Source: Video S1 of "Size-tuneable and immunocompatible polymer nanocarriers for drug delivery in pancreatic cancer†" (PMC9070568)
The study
The authors make nanoparticles of Pluronic F127 and polydopamine in three sizes (40, 60 and 100 nm) and test them in vitro on human pancreatic cancer cell lines (AsPC-1, BxPC-3, MIA PaCa-2, PANC-1) for toxicity, uptake and delivery of the drug SN38.

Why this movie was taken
It appears to belong to the live-cell toxicity test of the carriers without drug. Cells were seeded at 2000 per well in 96-well plates, grown for 24 h, then given nanoparticles (0.01–100 µg/mL) or left as untreated controls. Which cell line is shown, and whether this well is treated or control, is not stated. Single brightfield panel, no fluorescent marker, IncuCyte S3, 10× objective, one image every 3 h; printed clock from 0 to 3 days. Scale bar 400 µm; field 1.75 × 1.29 mm.

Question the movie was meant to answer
How do the number, area coverage and shape of the cells behave over 72 h under this condition?

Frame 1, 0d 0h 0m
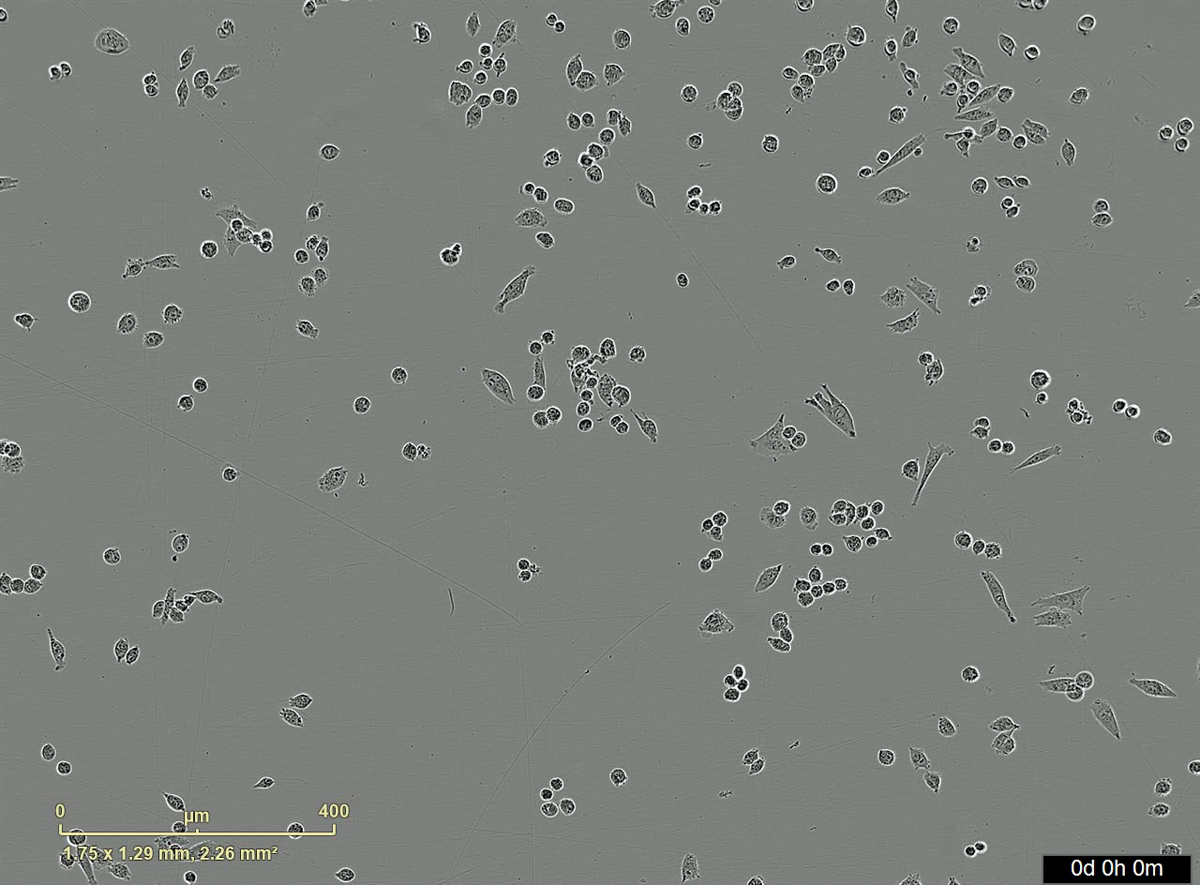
These are human pancreatic cancer cells growing as a sparse adherent culture. Such cells normally grip the substrate through integrin adhesions, flatten as actin pushes the membrane outward, crawl, round up to divide and respread as two daughters. Coverage therefore reports spreading as well as cell number. The experiment asks whether this cycle continues for three days if the cells take up drug-free Pluronic F127/polydopamine carriers. Those particles, at 40–100 nm, are too small to resolve here, so only the cells' responses can show toxicity, and this well may be an untreated control.

At the start the cells are far from confluent, occupying perhaps a tenth of the surface or less, as single cells and small clusters with ample room to grow. Most are still compact and round with bright, refractile edges, while a minority have flattened into spindles or polygons with pointed protrusions. About a day after seeding, so many round cells cannot all be in mitosis; most are probably weakly attached or slow to spread, although some close pairs could be recent daughters. MIA PaCa-2 and AsPC-1 cultures are known to mix round and spread cells, but this does not identify the line. A few ragged, granular bodies may be dying cells; widespread blebbing or fragmentation is not evident. A single frame cannot separate poor attachment from early damage.

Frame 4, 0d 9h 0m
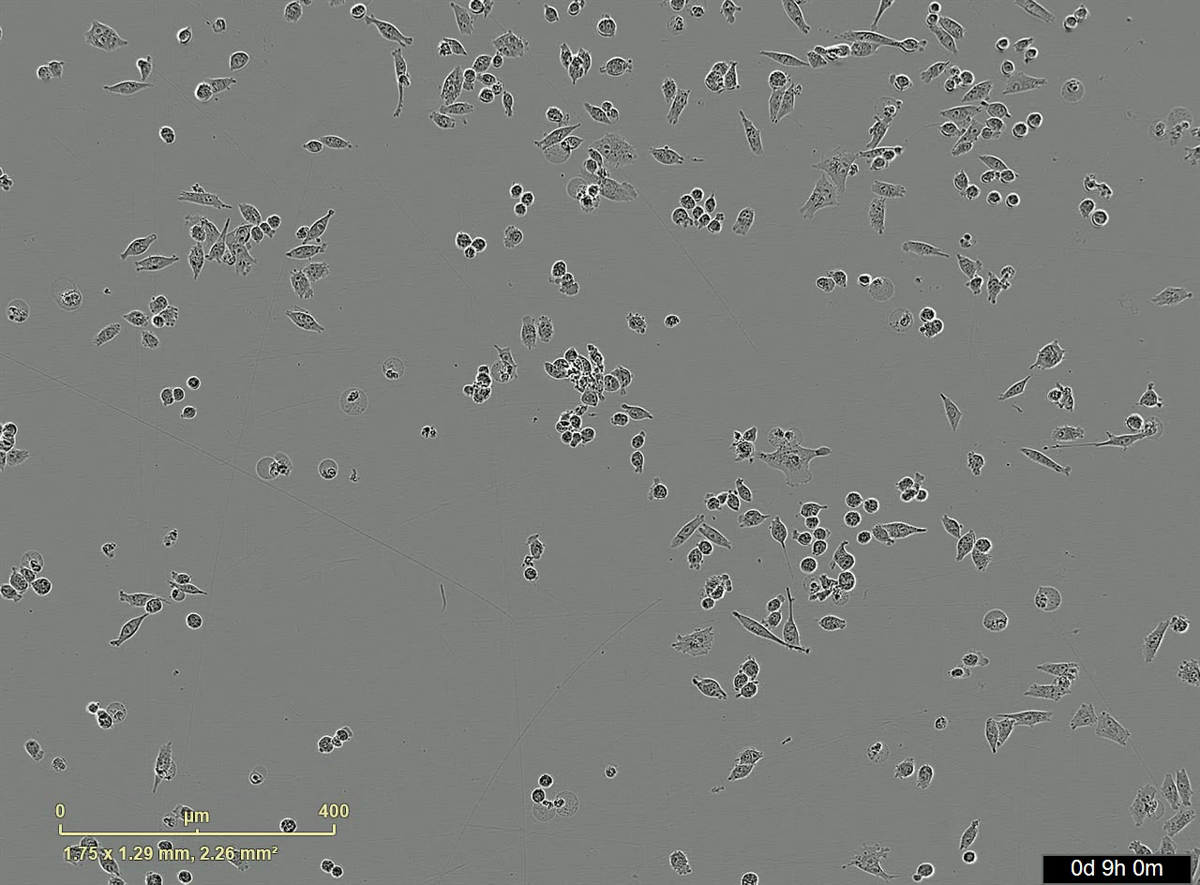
The culture is splitting into two fates: many cells are spreading and crawling, while a minority die by swelling. More cells are now spindles or broad polygons with pointed ends, and neighbours have rearranged, so adhesion and actin-driven protrusion clearly work in this well. This supports slow spreading as part of the explanation for the early round cells, although many remain round. Coverage rises modestly, probably more from flattening than from division.

From 3 h onward, scattered cells carry or become pale, thin-walled balloons, often with a shrunken granular remnant inside or to one side; such balloons were not evident at the start. Water entry probably dilutes the cytoplasm, bringing its refractive index close to that of the medium, while the membrane lifts off the cortex. This suggests lytic death, such as oncosis, secondary necrosis or a pyroptosis-like process, which brightfield cannot distinguish. Balloons sit beside healthy-looking spread cells, so death is patchy; without a matched control, it cannot be attributed to carriers.

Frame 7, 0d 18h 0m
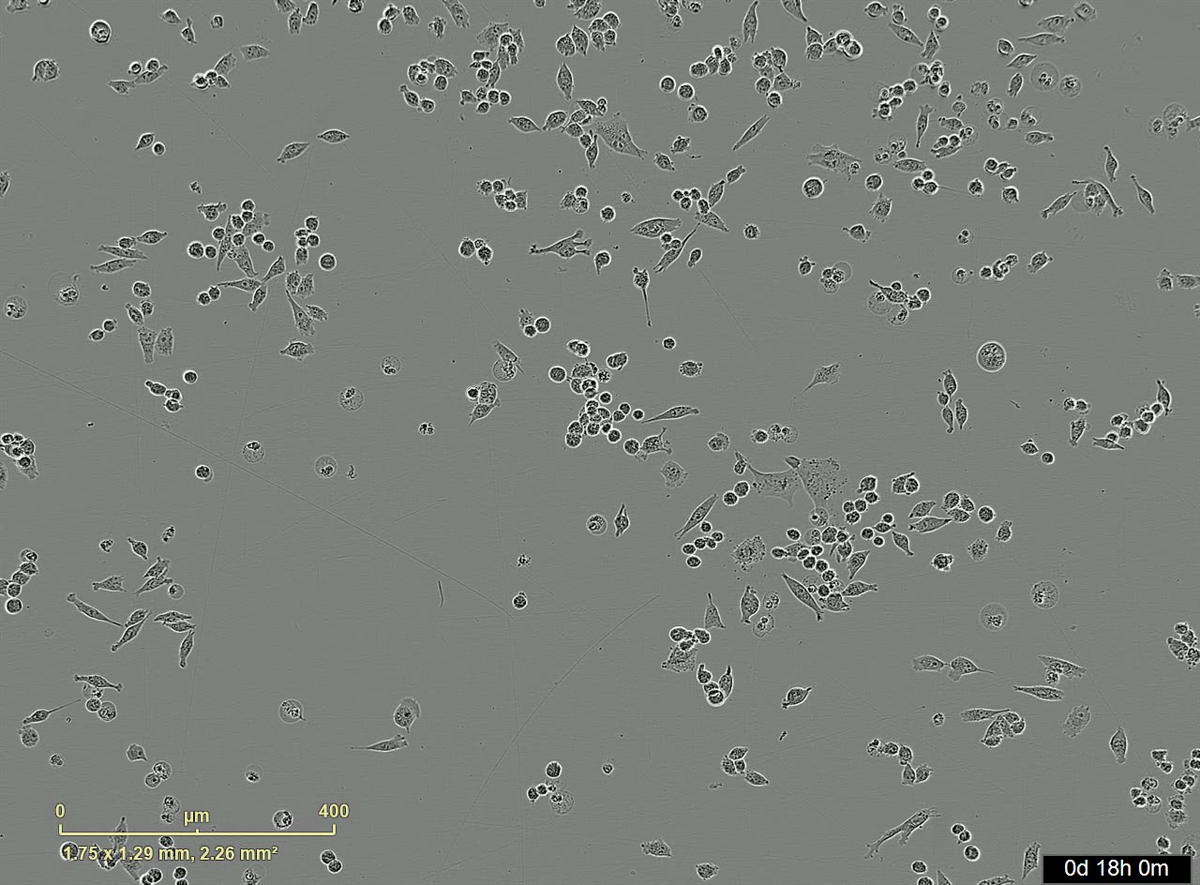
The population is now probably growing as well as crawling, because proliferation appears to outpace a low, continuing level of death. In an isolated group near the scale bar, about half a dozen cells become roughly ten; several are compact at 12 h and spread as spindles by 18 h, as expected if they divided and respread. Three-hour sampling skips most mitoses, so immigration cannot be fully excluded. Elsewhere, small round cells accumulate in pairs and clusters while spindles turn over, suggesting that cells switch between round and spread states. Roundness is therefore not simply slow attachment or damage, and coverage can lag behind number.

Several balloons persist almost in place, so these dying or dead cells linger and still count toward area; a few new ones appear. One cell has rounded and enlarged over several frames, possibly a delayed mitosis in a polyploid cell or early swelling. A few very broad, granular cells may be polyploid or senescent-like.

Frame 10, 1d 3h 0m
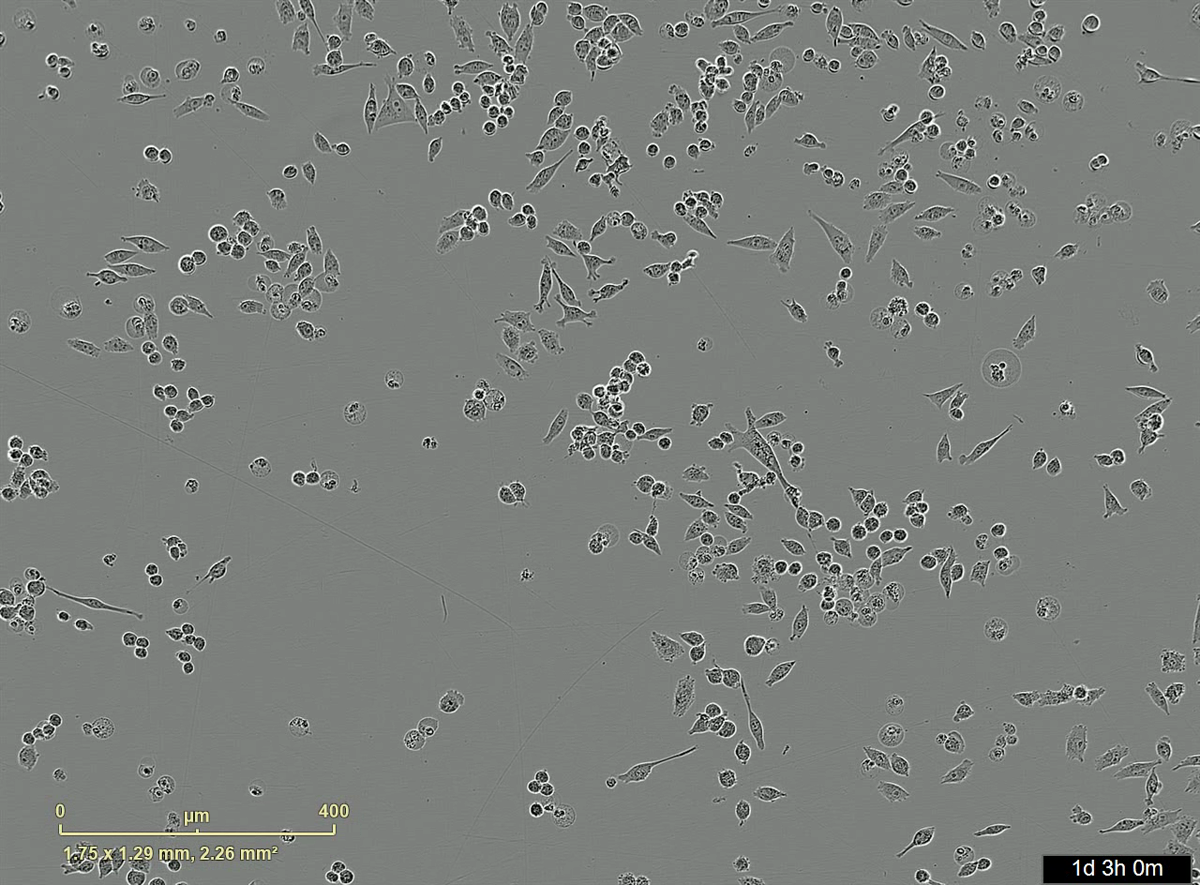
Proliferation still appears to outpace death, and the cells keep switching between spread and round. The isolated group above the scale bar, mostly spindles at 18 h, becomes largely compact pairs and small clusters with somewhat more cells by 27 h. Successive divisions would explain the pairs, but some cells probably just rounded up, and immigration remains possible. Elsewhere, more spindles and polygons fill the gaps, so attachment and crawling persist.

The enlarged round cell right of centre resolves toward death: by 21 h it is a thin-walled balloon around a shrunken, granular remnant, and it stays so through 27 h. Membrane failure and water entry probably took under 3 h; a failed mitosis could have come first. New balloons also appear in the crowded lower-central cluster.

Of two very broad central cells, at least one pulls in its margins, becomes star-shaped, then elongates with a long tail. This probably reflects actomyosin contraction and repolarisation, so breadth alone did not mean an inert, senescent-like state.

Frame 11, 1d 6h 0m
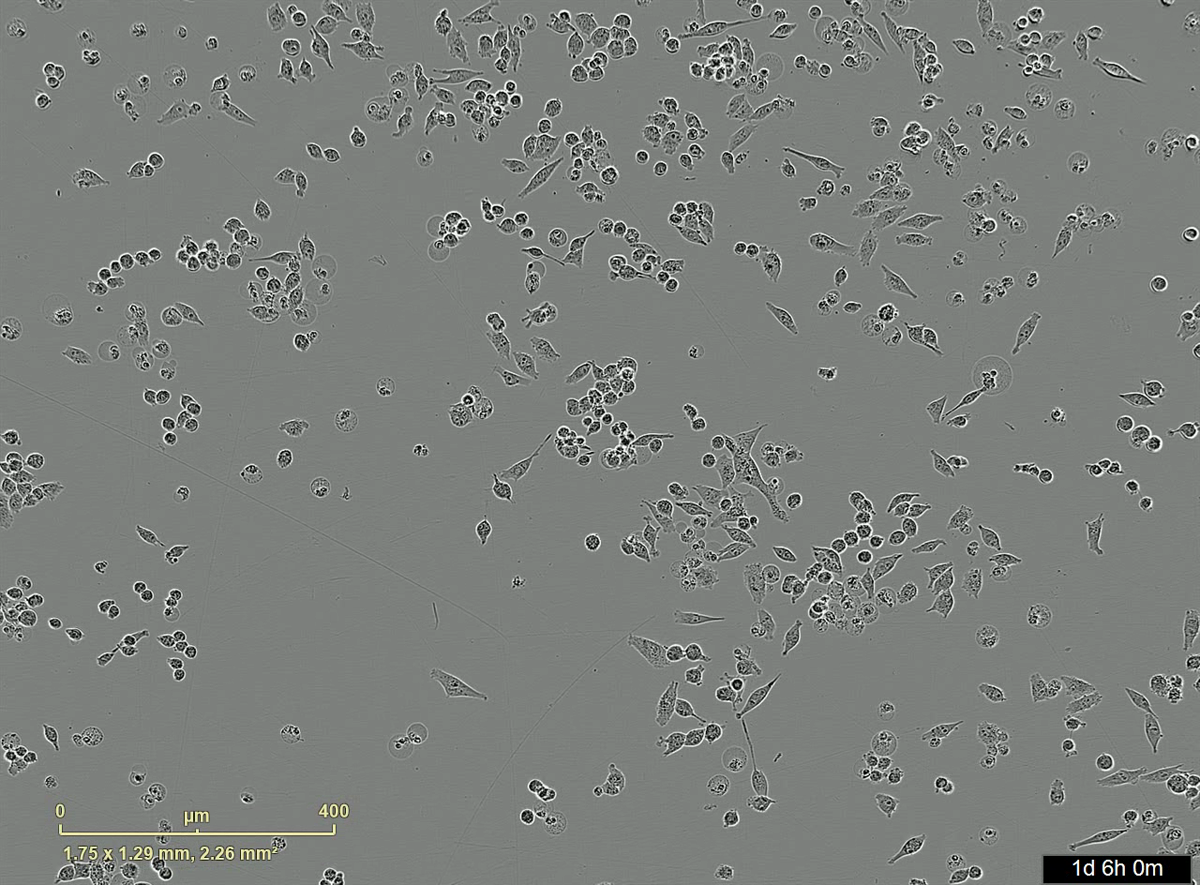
The cells are cycling between spread and round while lytic death continues beside them. At left, about four spindles give way to a chain of roughly seven small round cells. Mitotic rounding and division would explain both the size and the count, though neighbours may have joined. Conversely, a round cell in the open area right of the scale bar appears to have flattened into a broad, pointed spindle, so adhesion and spreading can be completed within 3 h.

The giant central cell keeps its body but shortens and thickens its long tail, probably by rear contraction, supporting the view that it remains active. Below it, what is probably one tailed cell has moved tens of micrometres, its process trailing behind.

New pale balloons appear in the left and central clusters and below centre, while the large one at right persists, now touching a live-looking spindle. Death thus remains patchy, and no overall collapse is visible.

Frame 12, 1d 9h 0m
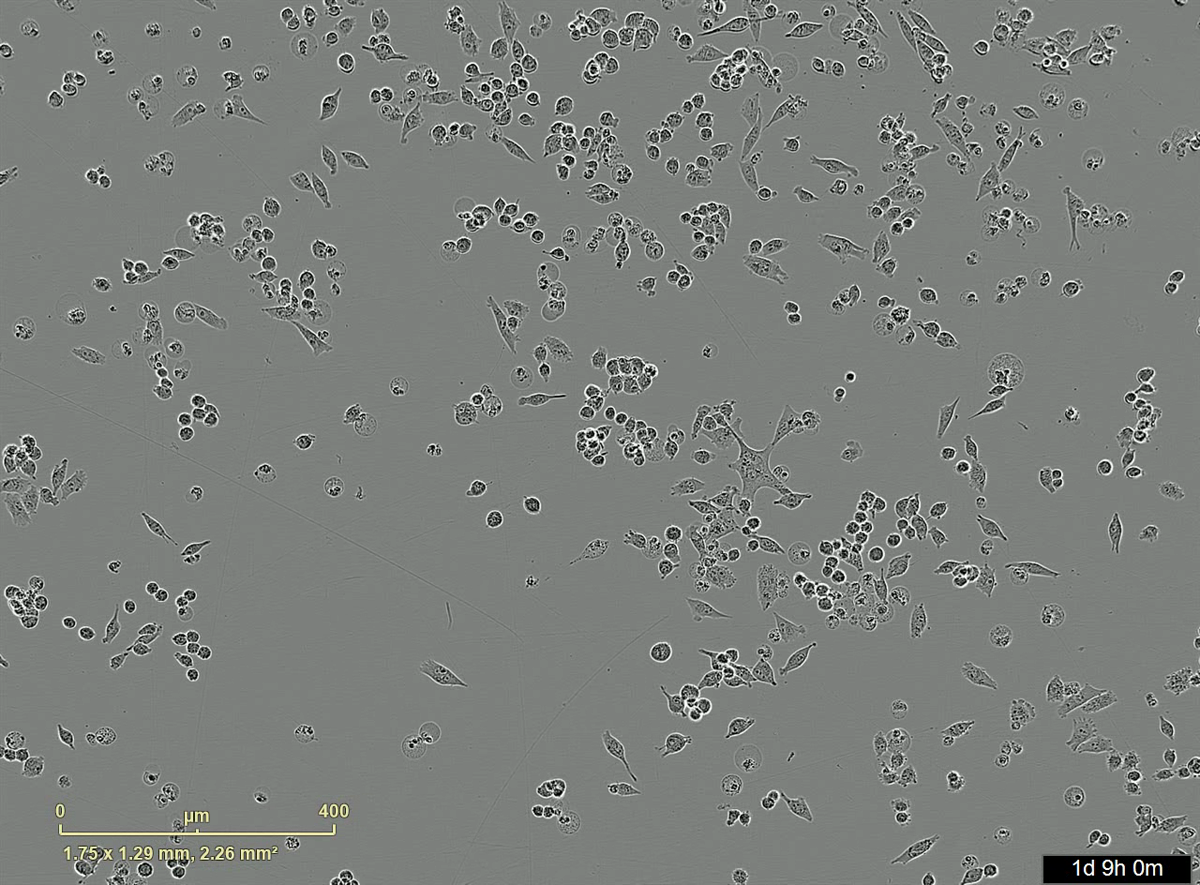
The giant central cell is actively re-spreading: its two-ended body has broadened into a star with several arms and inward-curved edges. Such edges usually mean that actomyosin pulls between a few strong adhesions, so it is probably testing several directions before choosing a new front.

Other cells go the opposite way. Lower in the field, a large polygon appears to have become a bright, enlarged sphere; this could be mitotic rounding or the start of lysis, and one frame cannot decide. The tailed cell left of the giant has probably also rounded, losing its process. The left chain of small round cells now includes flattened ones, fitting daughters that respread.

Lytic death continues: new balloons appear along the upper-central chain, and one lies where a spindle had been, so spread cells may also die within 3 h. Round and spread cells persist around them, with no obvious change in overall coverage.

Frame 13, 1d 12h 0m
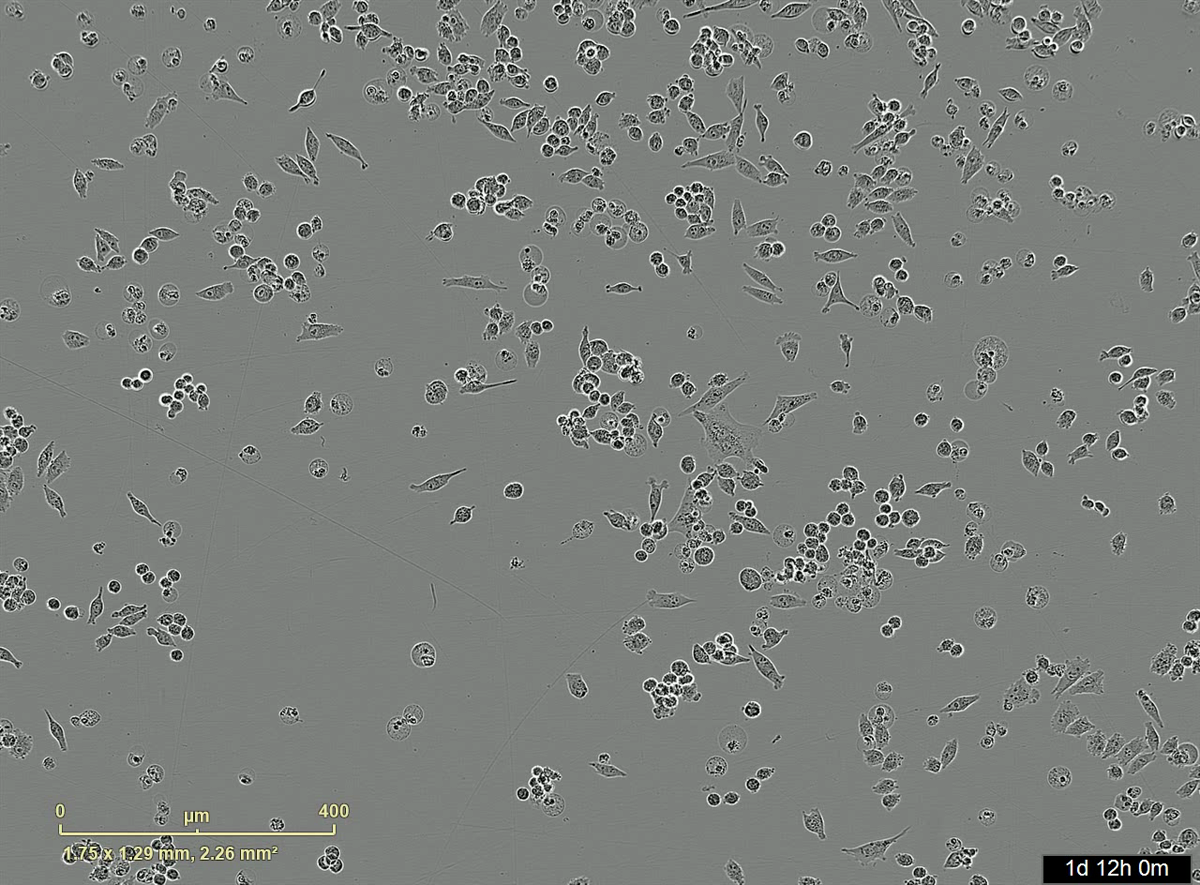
The giant central cell has spread on, its star turning into a thin, broad sheet with granular cytoplasm. Its front and sides have filled in between the former arms, probably as actin-driven lamellipodia advanced over the adhesions, while one inward-curved edge remains below. It has therefore favoured spreading over travel for now. Nearby, a smaller cell shows a scalloped, fan-shaped front typical of active protrusion.

Once a small field shift is allowed for, the enlarged lower sphere is replaced by two adjacent cells rather than a balloon, so mitosis is now its likelier explanation. The compact group at left also rises from about six cells to eight or nine, which fits division, though immigration remains possible.

The isolated broad spindle at lower left has met a different fate: it has become a sphere nearly 40 µm across, with a pale interior and a dense, granular mass pressed against one side. That lopsided layout resembles the balloons elsewhere more than the evenly filled interior of a mitotic cell, so it is probably dying by swelling. More cells in the upper-central ring have also become thin-walled balloons, and older ones persist.

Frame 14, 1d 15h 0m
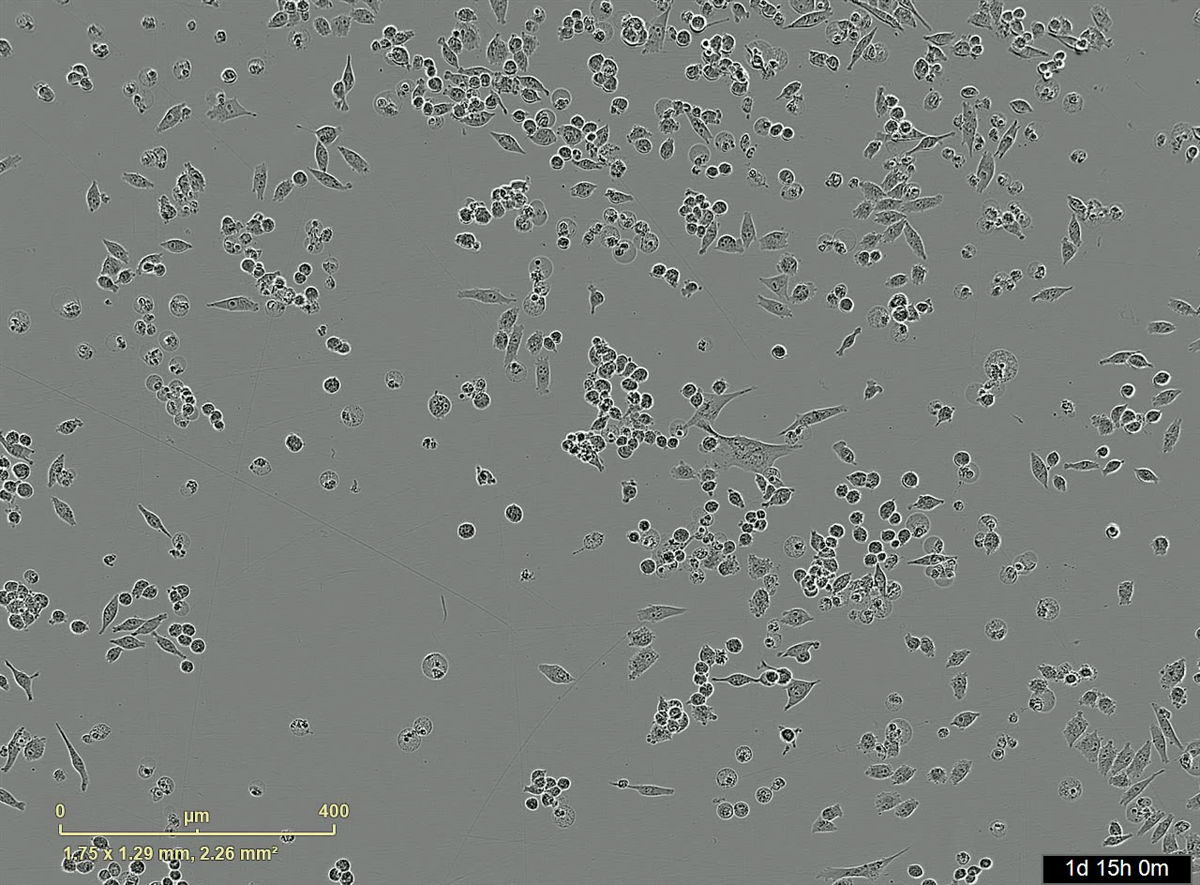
The giant central cell has reversed its spreading and repolarised: its broad lower sheet has drawn in, leaving a body stretched along one axis with a long arm on one side and a narrow process toward its neighbour on the other. Actomyosin contraction probably pulled in the weakly anchored margins while adhesions held the two ends. It has not visibly travelled far, so this is renewed exploration rather than sustained migration. The neighbour above it has also broadened.

The cluster to its left has gained compact round cells, roughly two dozen becoming about thirty, while its upper spindle is no longer recognisable. Division probably contributes, along with rounding and arrivals that three-hour sampling cannot exclude.

Lytic death also continues, and it reaches cells that looked healthy 3 h ago. In the compact left-hand group that had just gained members, several cells are now pale balloons around granular remnants, so recent growth gave no protection. Right of the upper-central cluster, a trio of compact cells now includes a balloon with shrunken remnants. The older ring of balloons barely changes, so dead cells still inflate the measured coverage.

